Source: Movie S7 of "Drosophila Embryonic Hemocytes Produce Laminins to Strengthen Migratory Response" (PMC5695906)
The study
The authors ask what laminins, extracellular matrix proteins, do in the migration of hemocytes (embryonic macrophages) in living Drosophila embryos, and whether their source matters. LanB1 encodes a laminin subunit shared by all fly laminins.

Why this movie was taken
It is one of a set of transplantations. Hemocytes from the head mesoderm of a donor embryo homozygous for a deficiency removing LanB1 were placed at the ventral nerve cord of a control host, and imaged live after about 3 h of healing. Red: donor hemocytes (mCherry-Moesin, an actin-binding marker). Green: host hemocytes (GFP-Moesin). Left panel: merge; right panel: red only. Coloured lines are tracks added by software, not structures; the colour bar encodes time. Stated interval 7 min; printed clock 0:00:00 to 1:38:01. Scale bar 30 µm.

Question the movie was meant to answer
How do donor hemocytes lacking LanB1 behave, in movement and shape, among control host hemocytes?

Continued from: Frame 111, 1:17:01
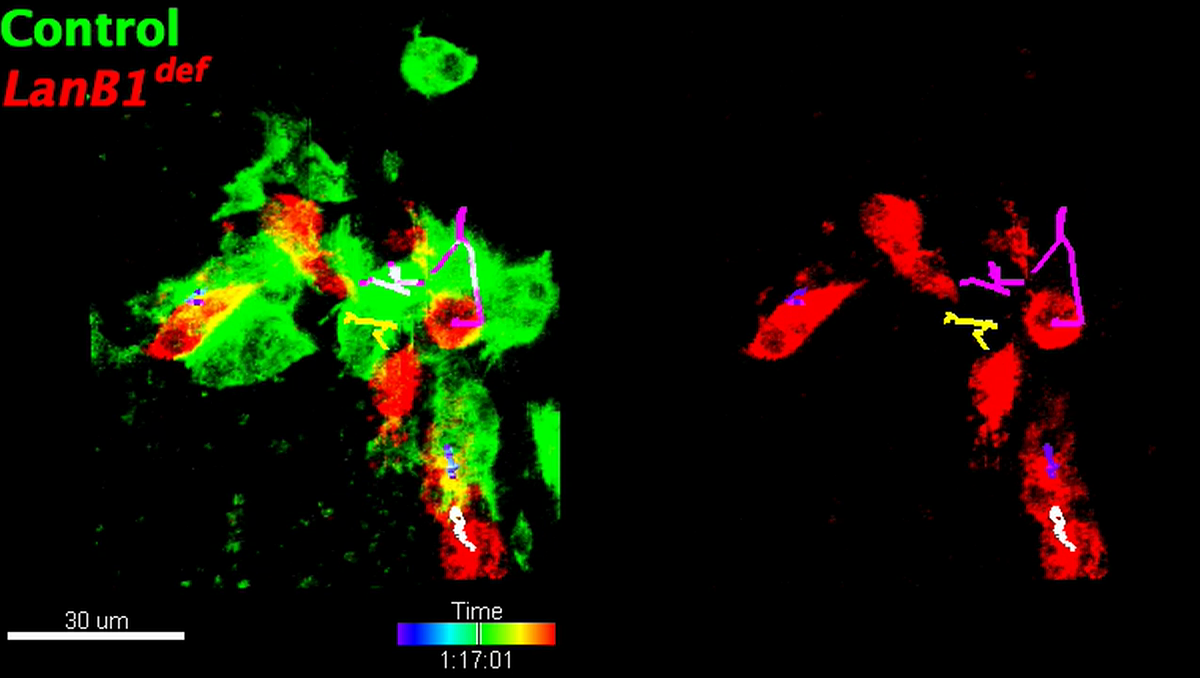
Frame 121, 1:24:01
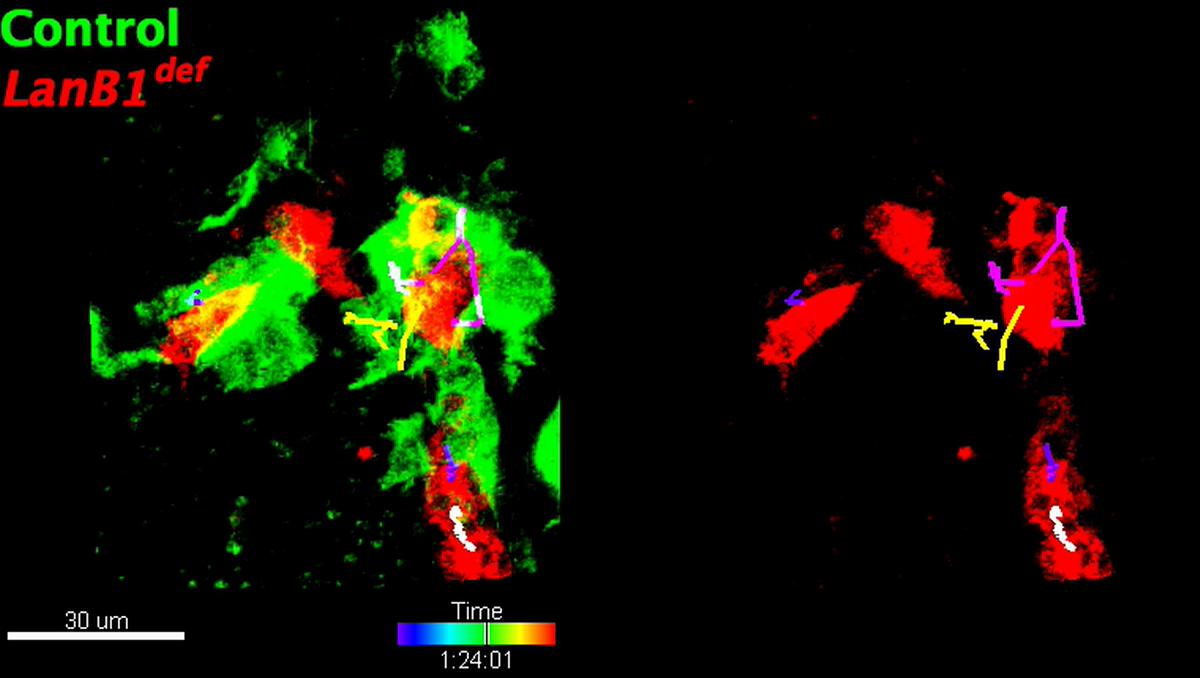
The LanB1-deficient hemocytes separate and come back together. The lower donor has left its place, and the likeliest explanation is that it reversed about 12 µm into the host sheet to join the upper donor. One mCherry-Moesin mass, larger than either cell was alone, now lies there. Contact repulsion alone would not drive this return. The host sheet spreads around the mass and may have drawn the cells in, or the donor crawled along it. Seven minutes between images leaves identities uncertain, and cell fusion need not be invoked because overlap would look the same.

The patches of the lower donor's frayed end have gone with it, so they were more likely a weak protrusion or host contact than debris left behind. The small mCherry-Moesin fragment nearby does not show shedding, because it lies within about 2 µm of where it was at 1:10, before the end frayed. The oval donor keeps its tapered process at the same length, so this protrusion has lasted at least 7 min. The thin donor's fading lobes give way to a brighter ring overlapping GFP-Moesin, either that cell rounding up or pieces held by a host cell. Host lamellae above the band thin to a strand, while the spindle and patchy pair stay nearly in place.

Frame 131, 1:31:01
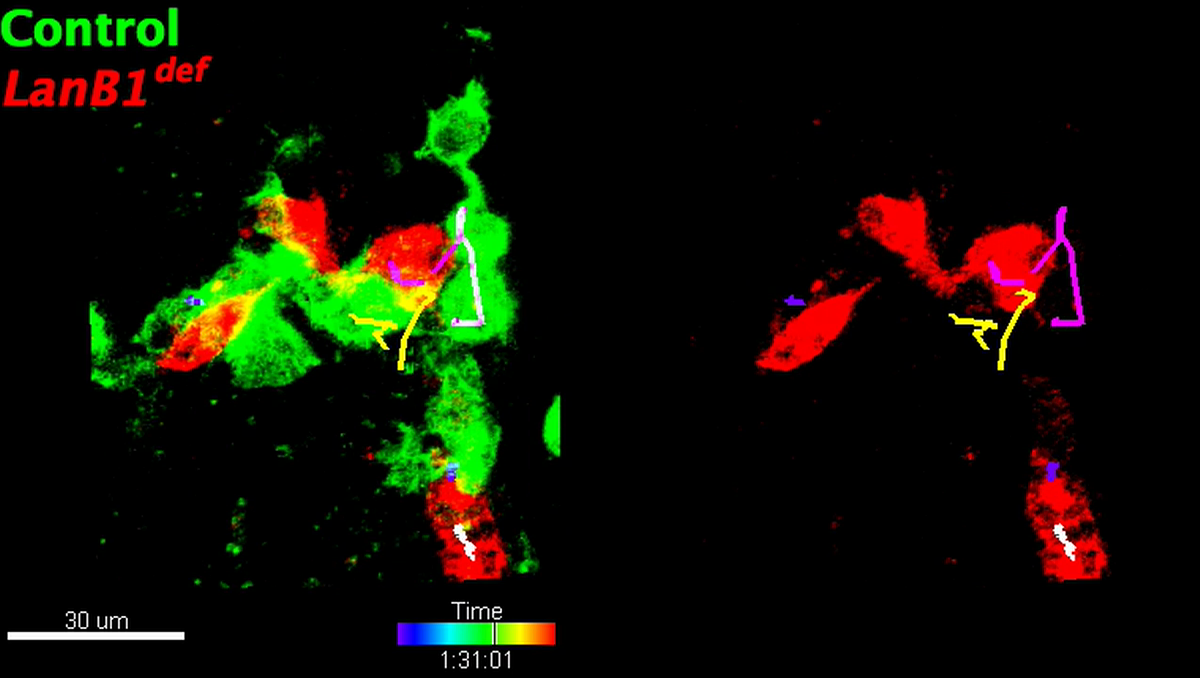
The LanB1-deficient hemocytes stay clustered, but the combined mass slips about 8 µm out of the host sheet and ends rounded along its upper edge. It still shows no broad lamella, only a short mCherry-Moesin tail overlapping host cells, so carrying by the host remains as likely as crawling. The ring is no longer separate; it probably merged into the outline of the mass or left the focal plane.

The oval donor's process, present since 1:17, now meets the mass through a narrow mCherry-Moesin neck. The process itself has not lengthened, so the mass coming toward it probably made the contact, although GFP-Moesin overlap there means a host cell may be bridging them.

Host cells reorganise more: their sheet divides into a rounded lamella under the mass and a two-lobed cell beside it. Above, a round host cell is joined to the latter by a thin tether. It may be the more distant cell, arriving after about 15 µm of migration, or one retracting from the sheet; a trace of GFP-Moesin still near the distant cell's place keeps the second reading open. The upper patchy donor loses the faint mCherry-Moesin of its host-covered end over about 6 µm, by retraction or by leaving view, while the spindle and lower patchy cell stay nearly in place.

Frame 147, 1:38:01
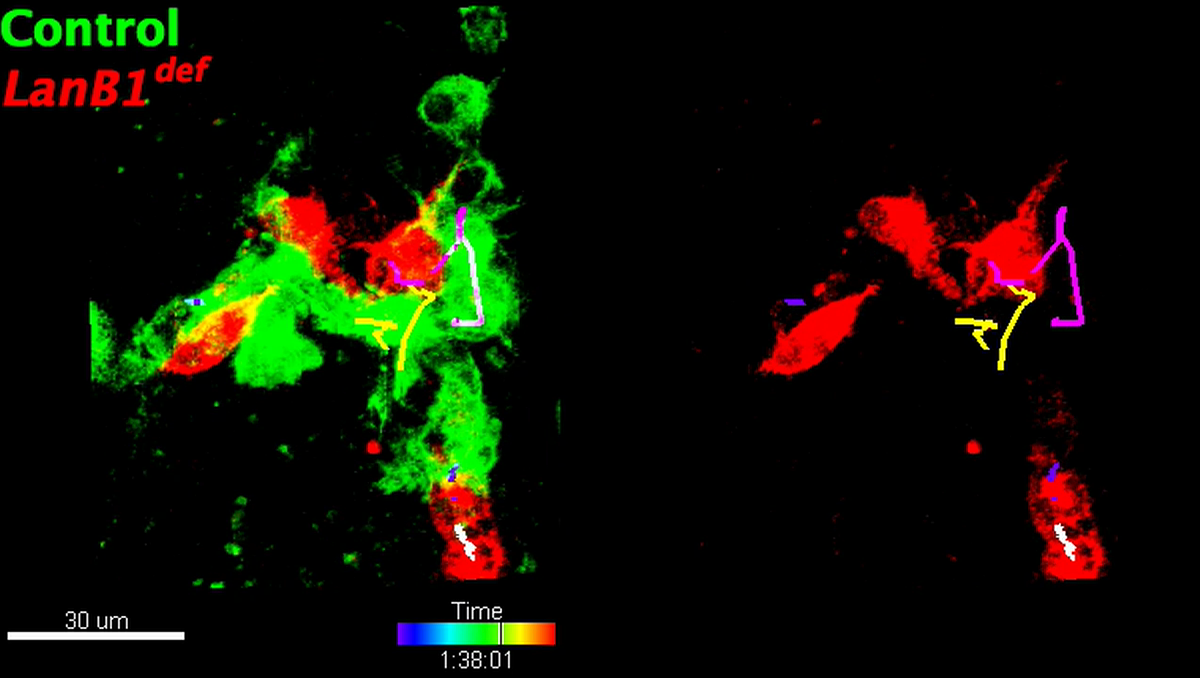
The clustered LanB1-deficient hemocytes make a long reach: the mass sends out a tapered mCherry-Moesin process of about 10 µm while its body moves only 1-2 µm. It is a narrow spike rather than a broad lamella, and GFP-Moesin runs along it, so the donor may be extending along a host process or being stretched by it. A small dark gap reappears in the mass, and the oval donor keeps the process it has held since 1:17.

Host cells rejoin their sheet beneath the mass and extend downward processes, one ending close to a compact donor fragment, possibly to engulf it. The round host cell above, which has a dark vacuole-like space, draws back about 5 µm. Its single thick tether gives way to thin processes looping around another dark space, next to the tip of the donor's spike.

The spindle and patchy pair moved little at each step, but not overall: the spindle ends about 10 µm from its starting place, and the boundary between the patchy cells has shifted about 6 µm the same way. Over 98 min, the mutants protrude and shift but rarely spread, despite laminin-competent neighbours. This fits a need for their own laminin, but without transplanted control donors here, grafting damage or other deleted genes remain possible.

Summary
Hemocytes spread and migrate when actin-rich lamellae grip matrix through receptors such as integrins. Here, LanB1-deficient hemocytes sat among hosts that should still secrete laminin. Host cells repeatedly rebuilt broad lamellae, breaking up their band by 0:28 and forming sheets around the donors.

Donors were mostly compact but not inert. Two reshaped and reversed early (0:00-0:28), shifted after contacts (0:49-0:56), and moved apart as a thread formed between the lower and thin donors (1:03-1:10). Single steps reached about 14 µm, usually without a visible lamella and often alongside host movement. The upper and lower donors probably rejoined by 1:24, and the mass extended a narrow process at 1:38. One thin donor branched at 1:03, then broke into lobes. The oval donor, almost stationary, gained a broad process by 1:17, perhaps joining one of those lobes, and kept it to the end.

The spindle and patchy pair moved little per step, but the spindle shifted about 10 µm over the movie, and the boundary between the patchy cells about 6 µm the same way.

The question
The movie answers this partly. LanB1-deficient hemocytes stayed alive, remodelled actin and moved in irregular, reversing steps, but rarely kept broad lamellae, while neighbouring hosts did (0:00, 0:35, 0:56, 1:17, 1:38). The donors varied: some barely shifted between frames, some jumped, the thin one spread briefly (0:56-1:03), and the oval one held a process for about 20 min. In other work, laminin diffuses through the fluid around hemocytes, which supply only about 30% of the embryo's laminin α (PMC5714436), so the donors probably had laminin within reach. Poor spreading despite this suggests that a hemocyte may need its own laminin.

The movie cannot prove that. It shows few donors in one embryo, no laminin signal, no grafted control donors and no host tracks for speed comparison, and the deficiency may remove other genes. In a companion movie of control donors in a control host, some tracks span about 25-40 µm, but other donors stay within about 10 µm and some are compact. Grafted controls therefore vary too, and the effect needs many cells to measure.

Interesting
1. Donor movements often follow contact, and a thread about as fine as a retraction fibre links two separating donors (0:49-1:10). In other work, the linking actin fibre and repulsion need lamella-to-lamella contact (PMC4398973), which these donors mostly lack, and at 0:49 only one body moved. Contacts may still store tension, or hosts may pull. I am moderately sure of the association and unsure of the cause. Faster imaging of actin and membrane, with laser cutting of the thread, would test recoil.

2. A dark gap in the upper donor appears, fills and returns (0:35, 1:03, 1:17), and the final mass has a small one too. It could be a corpse-containing phagosome, or a focal change. Contact with many corpses slows embryonic hemocytes elsewhere, but vacuole load did not predict speed in the corpse-overloaded mutants (PMC7428013), so a vacuole alone would not explain poor movement. Confidence is low. Three-dimensional imaging with corpse and phagosome markers, and donors in embryos lacking apoptosis, would test this.

3. The spindle and patchy pair shift in a similar direction while other donors jump. A small donor fragment, if it is the same one throughout, also ends about 10 µm along that way, although fragments should not crawl, so host or tissue carriage is a fair guess. Whole-field drift is unlikely, because the oval donor's body stays in place and background specks shift no more than about 2 µm. I am fairly sure of the shift and unsure of its cause. Labelled nerve-cord landmarks would separate tissue movement from crawling; removing nearby hosts would test carriage.

